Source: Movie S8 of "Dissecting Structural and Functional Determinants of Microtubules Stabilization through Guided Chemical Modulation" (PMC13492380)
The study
The authors make paclitaxel derivatives, measure how each changes microtubule structure, and test how the drug-treated microtubules work with motor proteins and Tau.

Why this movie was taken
It belongs to a set on intracellular transport in live, undifferentiated SH-SY5Y human neuroblastoma cells. Red is a Cy5-labelled peptide, either Cy5-KBP (binds kinesin-1 light chain; the probe in S8) or Cy5-DBP (binds dynein light chain LC8). Grey is probably transmitted light. If S8, cells received 1 µM paclitaxel; other movies in the set use vehicle (DMSO) or other taxanes. Single panel, confocal, two-layer z-stacks about every 1.8 s for 3 min; printed clock 00:00 to 02:59 (min:s). Scale bar 10 µm.

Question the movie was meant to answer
How do the labelled particles move in these cells under this treatment, how far and how fast?

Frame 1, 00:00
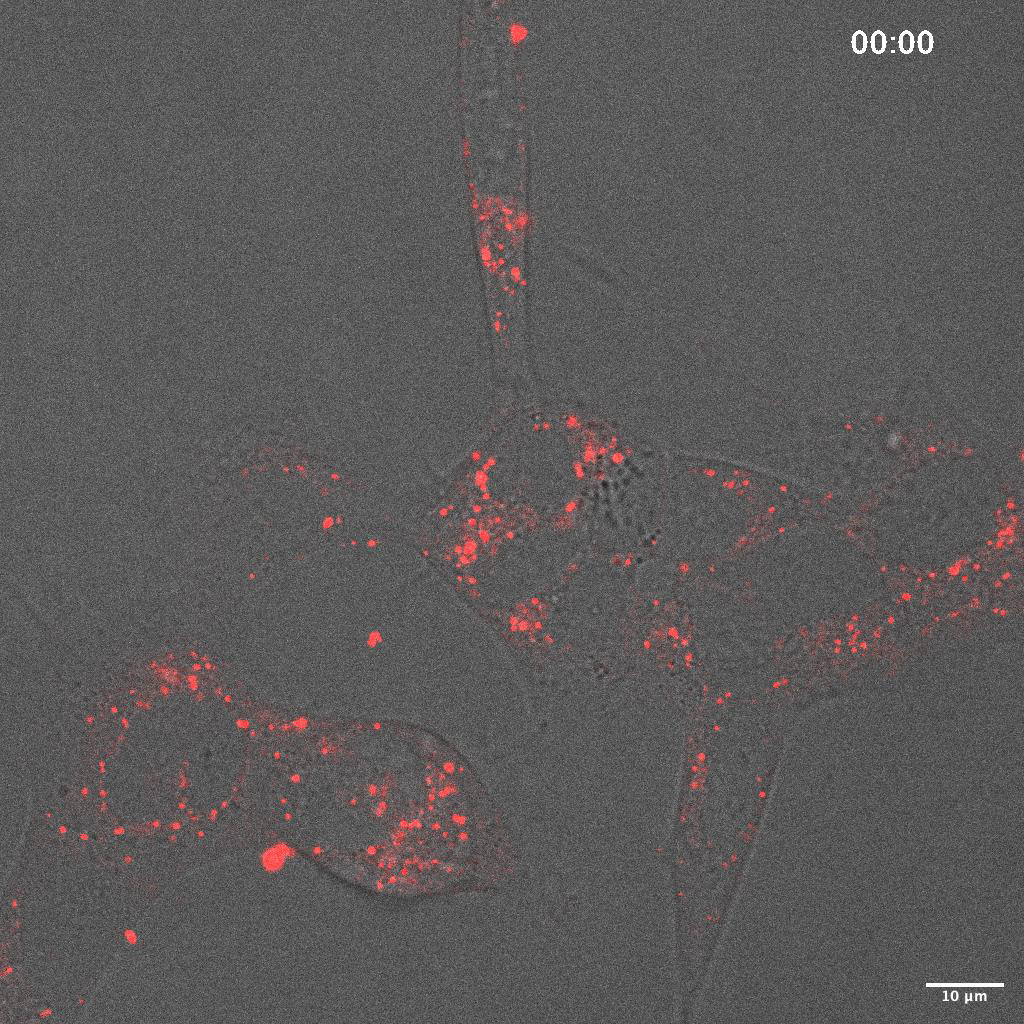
These SH-SY5Y neuroblastoma cells move organelles along microtubules, with kinesin-1 generally walking toward plus ends, often near the cell edge, and dynein toward minus ends, usually near the cell centre. The Cy5 peptide, probably the kinesin light chain binder KBP, sits in discrete spots rather than spread through the cytosol. Most of it is therefore probably inside or on vesicles, likely endosomes or lysosomes after uptake, and a spot need not be carried by kinesin-1. If this is the paclitaxel movie, the drug has bound β-tubulin and stabilised the microtubules. In other cells this also bundles them and can detach them from the centrosome, so the experiment asks whether cargo still travels normally on the altered tracks.

At the start, the cells hold most of their labelled compartments around the nuclei, which stand out as spot-free ovals, and in dense clusters beside them. Such clustering fits dynein-driven gathering of late endocytic organelles, but one frame cannot show it. The broad process, the lower extension and the flat leftward extension also seem to hold a spot-free oval each, with darker or brighter bodies like nucleoli inside. They are therefore probably slender or flat cell bodies rather than neurites, and the packed group in the broad process would sit beside its own nucleus. The largest bright clumps lie at or outside cell margins and are probably peptide aggregates, not cargo. Motion cannot yet be judged.

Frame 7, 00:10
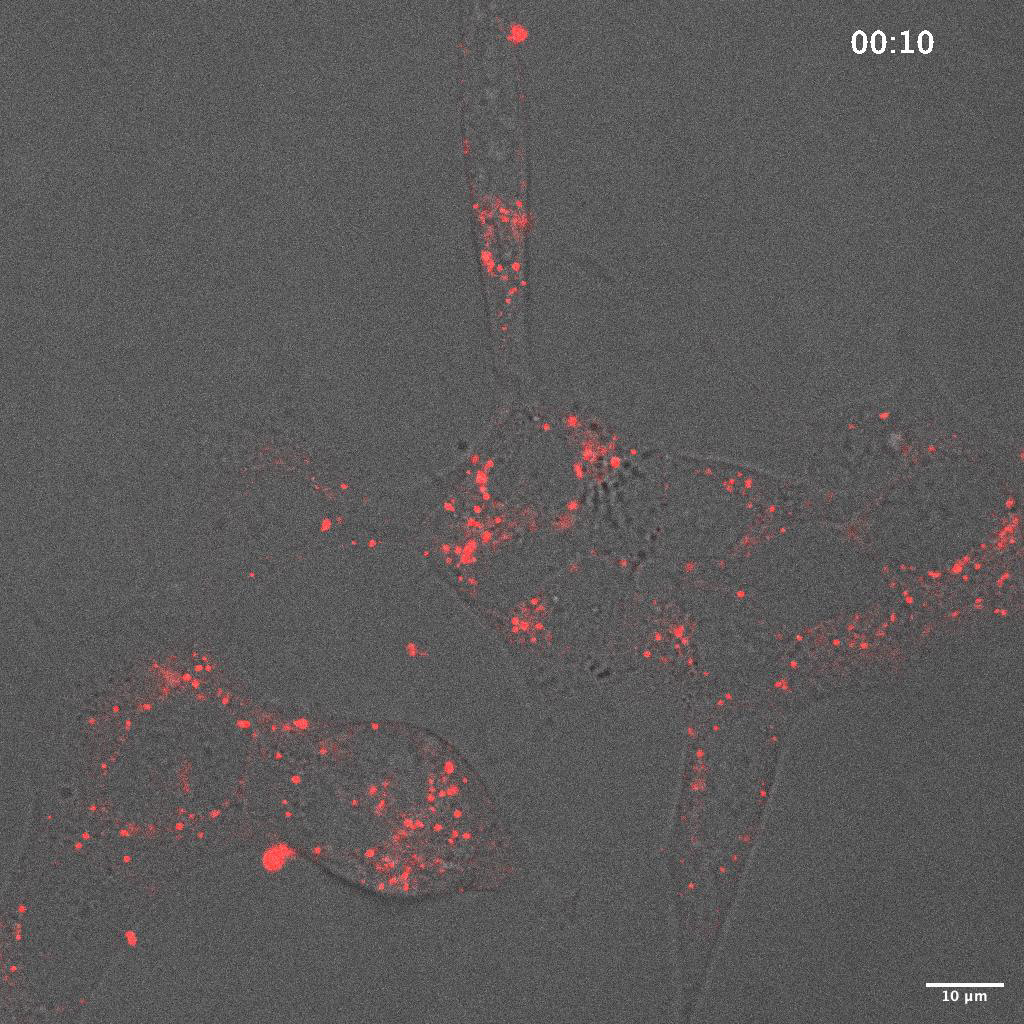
The cells keep most of their labelled compartments in place over these ten seconds, but one makes a directed slide that suits a motor. In the cell just above the lower extension, a compartment moves about 2.8 µm between 00:03 and 00:10, roughly 0.4 µm/s, along a nearly straight path past compartments that stay put. Neighbours staying still argues against cytoplasmic flow, and continuous visibility argues against a change in depth. With microtubule polarity unknown, neither kinesin nor dynein can be assigned.

Clusters beside the nuclei and the packed group in the broad process hold their overall arrangement, with members only shuffling locally. That fits crowded or tethered organelles, or opposing motors giving little net travel. In a clear part of the central cell group, another compartment appears at about 00:05 with no visible approach and stays nearly still, so entry from another focal plane is likely there.

The clump in the open space between the cells disappears, briefly returns, then reappears about 5 µm away, strengthening the reading that it is drifting extracellular aggregate, to be excluded from transport measurements.

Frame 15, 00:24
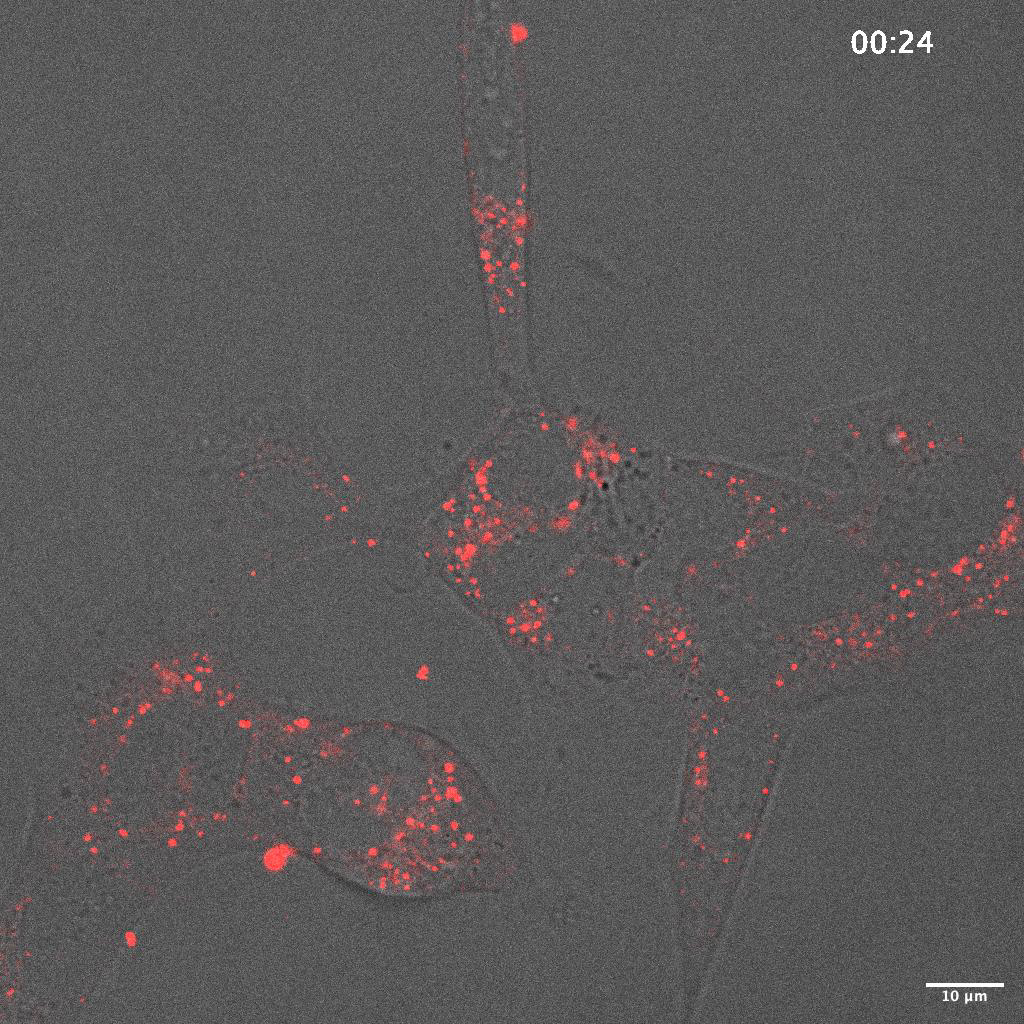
The cells still move most of their labelled compartments very little over these 14 seconds, and none shows a run I can follow from one end to the other. The clusters beside the nuclei keep their places, as expected for organelles that are crowded, tethered or pulled by opposing motors. In the broad process, the group stays put while its members reshuffle by a micrometre or two, and what looked like one elongated patch separates into distinct compartments, so nearby vesicles probably moved apart or came into better focus.

Sparser compartments change more. The recent arrival in the clear part of the central group has gone, and a bright one in the leftward extension gives way to fainter spots while a near neighbour holds still. Transport could explain both, but without visible paths, so could movement out of the thin imaged layers. Nothing here separates normal tracks from drug-altered ones.

The free clump vanishes, returns and wanders back and forth, as a diffusing extracellular aggregate would.

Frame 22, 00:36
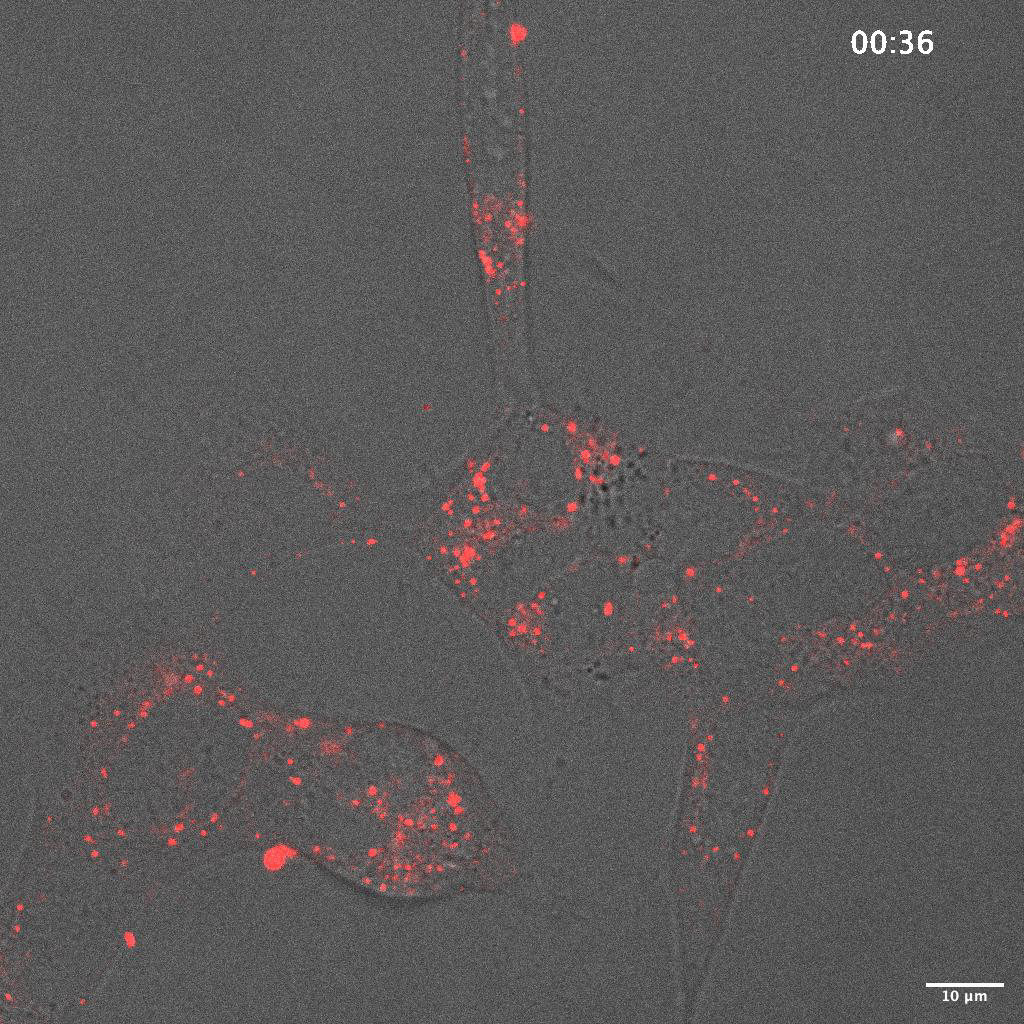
The cells carry few labelled compartments any distance in these 12 seconds, but one in the rounded cell makes a short directed move. The largest compartment near that cell's right upper margin has been still, then slides about 1.8 µm along the inside of the edge between 00:28 and 00:33, and stops. It stays bright throughout, so a change in depth is a poor explanation. A start, a run at about 0.3 µm/s and a stop suit a motor engaging briefly, although a pull on the surrounding cytoplasm is possible.

In the clear part of the central group, a bright compartment develops within two seconds where only a faint haze had been, then strengthens and stays almost still. It sits well away from the compartment that appeared and faded earlier, so it is a separate arrival, and its emergence in place points to vertical movement into the imaged layers. It may lie above or below a nucleus, or even be aggregate on the cell surface. A second compartment nearby also brightens in place without a visible approach path.

The clusters beside the nuclei persist, and the group in the broad process only regroups locally, through short pulls by opposing motors or jostling in crowded cytoplasm.

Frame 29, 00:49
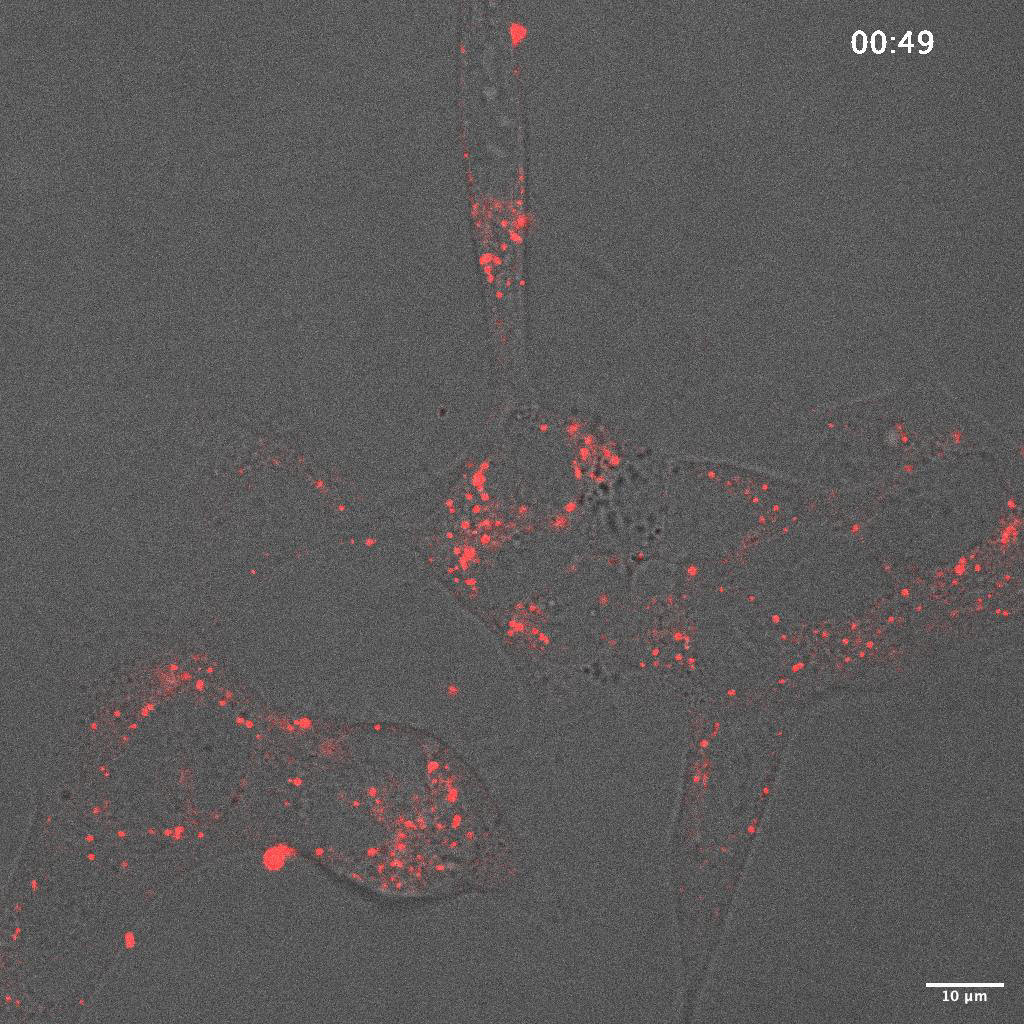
The cells now move two labelled compartments over short, directed paths, while most near the nuclei and in the broad process stay within a micrometre or two of where they were. One leaves the cluster between the central cells and the lower extension, travelling about 2.6 µm between 00:42 and 00:47, roughly 0.5 µm/s. The other, in the neighbouring cell on the right, moves about 2.2 µm from 00:44 and is slowing by 00:49. Both remain visible and pass compartments that hold still, so transient motor pulling explains them better than focus or bulk flow. The cluster loosens at its lower edge, partly because of that departure and perhaps partly because other members came into better focus.

The bright compartment in the clear part of the central group shrinks and fades step by step to a faint spot, moving sideways by less than about 1.5 µm. This gradual loss in place supports slow movement out of the imaged layers rather than a microtubule run. Elsewhere, confined movement could reflect tethering, crowding or altered tracks, and this movie alone cannot attribute it to a taxane.

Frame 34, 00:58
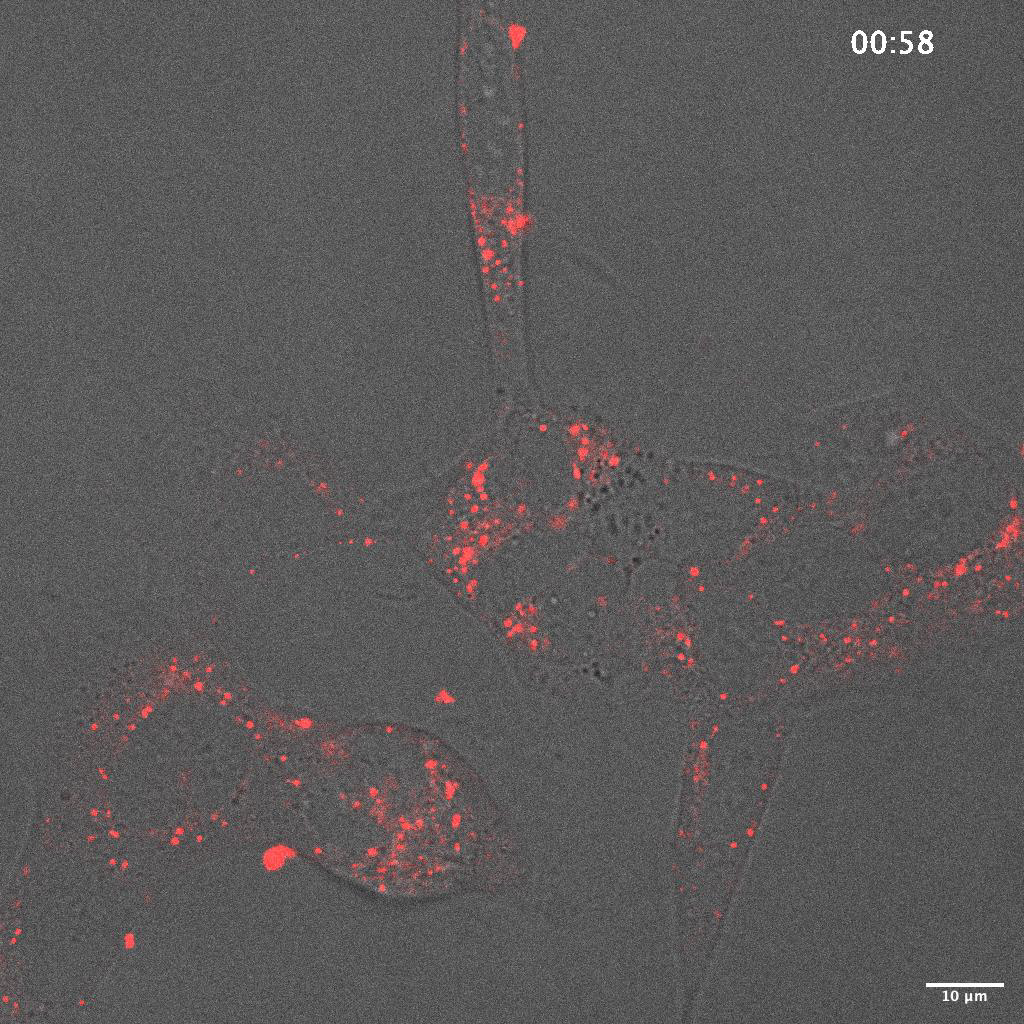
The cells now show hints of brief pauses and pulls on individual compartments, though still no long run. In the rounded cell to the lower left, one compartment at the upper margin holds still for about five seconds, then slides roughly 1.5 µm along the edge in four. Another at the top of the lower extension sits still, then shifts about 1 µm, mostly in one step. Stop-and-go movement fits a motor briefly engaging a microtubule better than steady drift, but crowding or cytoplasmic flow could also do it. Both movements run along cell borders, where microtubule polarity is unknown, so neither kinesin nor dynein can be assigned.

Near the edge of the lower extension, a small compartment becomes distinct about 3 µm from a persistent one; they may have separated, or it may have entered focus. The compartments that had spread along the lower edge of the nearby cluster largely fade again, so that loosening was probably partly a change in depth. Without a control, these short moves cannot be tied to paclitaxel.

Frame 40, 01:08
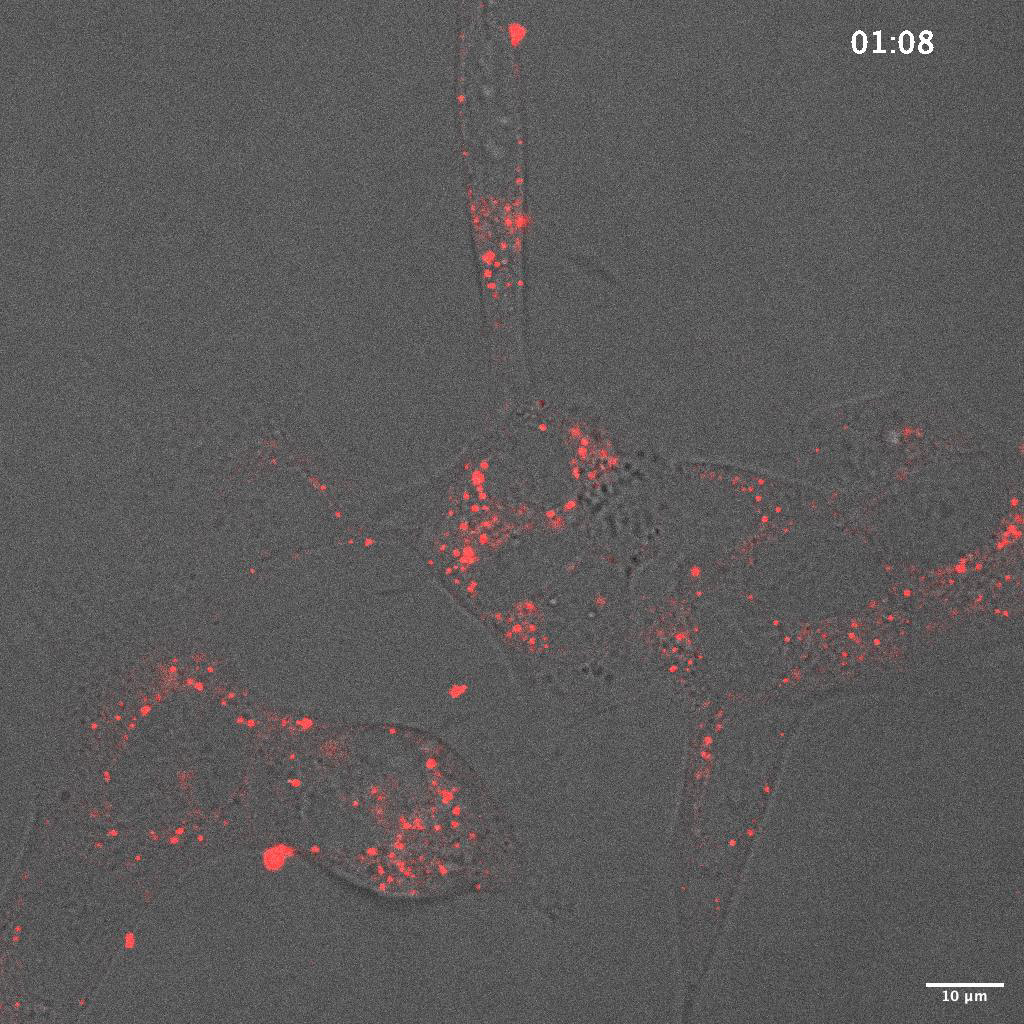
The cells hold most of their labelled compartments locally, but the two edges of the broad process now carry compartments in opposite directions. On one edge, a compartment slides about 2.8 µm toward the packed group, starting at 00:56 and stopping at 01:01, roughly 0.5 µm/s, then holds its position exactly. On the other edge, one creeps away from the group at about 0.2 µm/s through this interval. Opposite movement in one narrow cell rules out simple cell shift or bulk flow. Microtubules probably run along both edges, squeezed between the nucleus and the membrane, with either opposite polarity or different motors engaged.

The compartment in the clear part of the central group brightens again at nearly the same position within two seconds, persists for several seconds, then fades, so vertical movement through the imaged layers is much more likely than separate arrivals along microtubules.

Along one side of the lower extension, a hazy column resolves late in the interval into a short row of distinct compartments, while those along the opposite edge barely move. No sliding is visible there, so a change in depth is at least as likely as alignment on a shared bundle.

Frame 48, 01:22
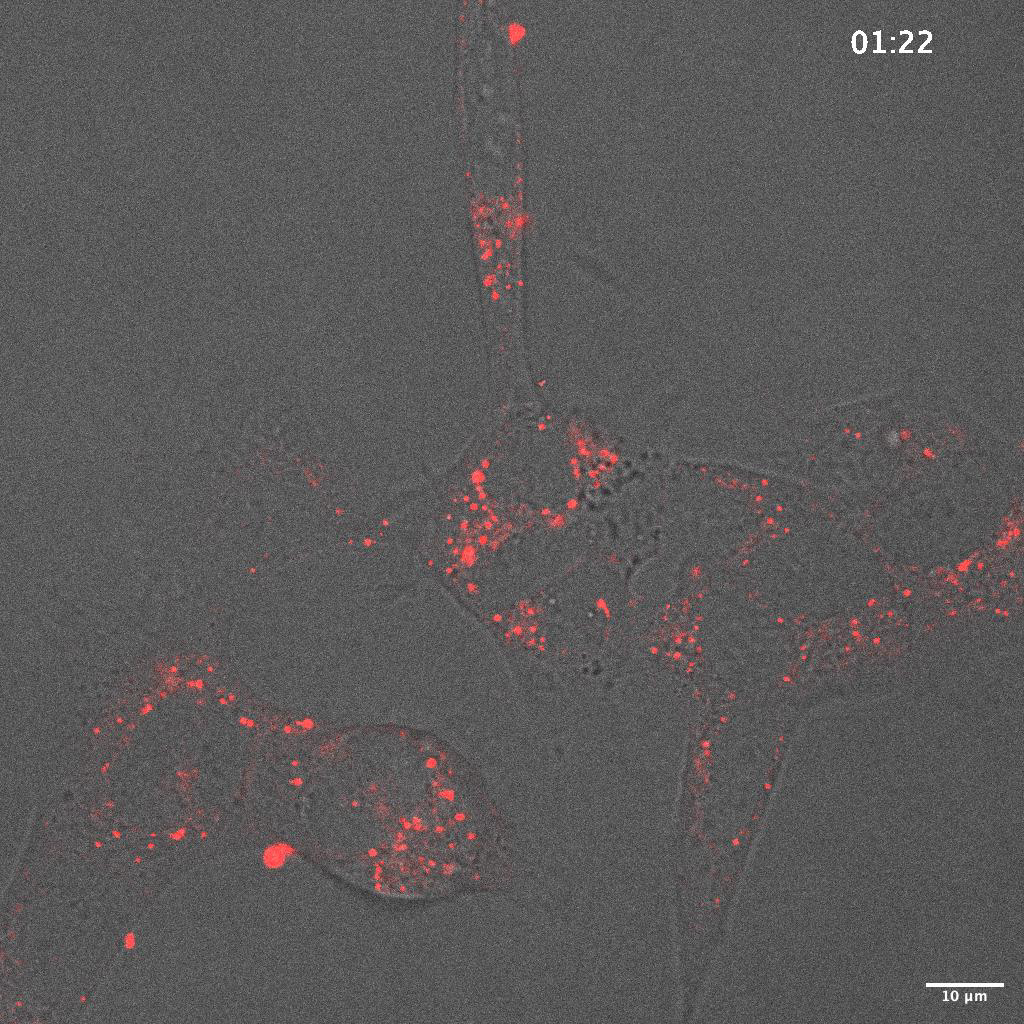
The cells make two motor-like moves while most compartments near the nuclei and in the broad process stay put. In the leftward extension, a compartment emerges close beside a stationary neighbour by 01:13, steps about 1.8 µm toward the central cells between 01:17 and 01:19, then reverses and travels about 3.3 µm the other way by 01:22, at nearly 1 µm/s. It is the only moving compartment there and stays bright, so this is probably one vesicle changing direction. Dynein and kinesin on a single vesicle produce such reversals without other regulators (PMC10662051), although switching between microtubules would also do it. With filament polarity unknown, neither direction can be given to a motor. In the cell at the far right, another compartment slides about 2.3 µm between 01:15 and 01:21 and then slows.

The recurring compartment in the clear part of the central group brightens by 01:13, then stays elongated from 01:15 to 01:22. A shape lasting that long is unlikely to be motion blur; it could be a tubular endosome, two adjoining vesicles or surface aggregate. Beside the cluster to its right, another bright compartment fades in place after 01:17, probably leaving the imaged layers.

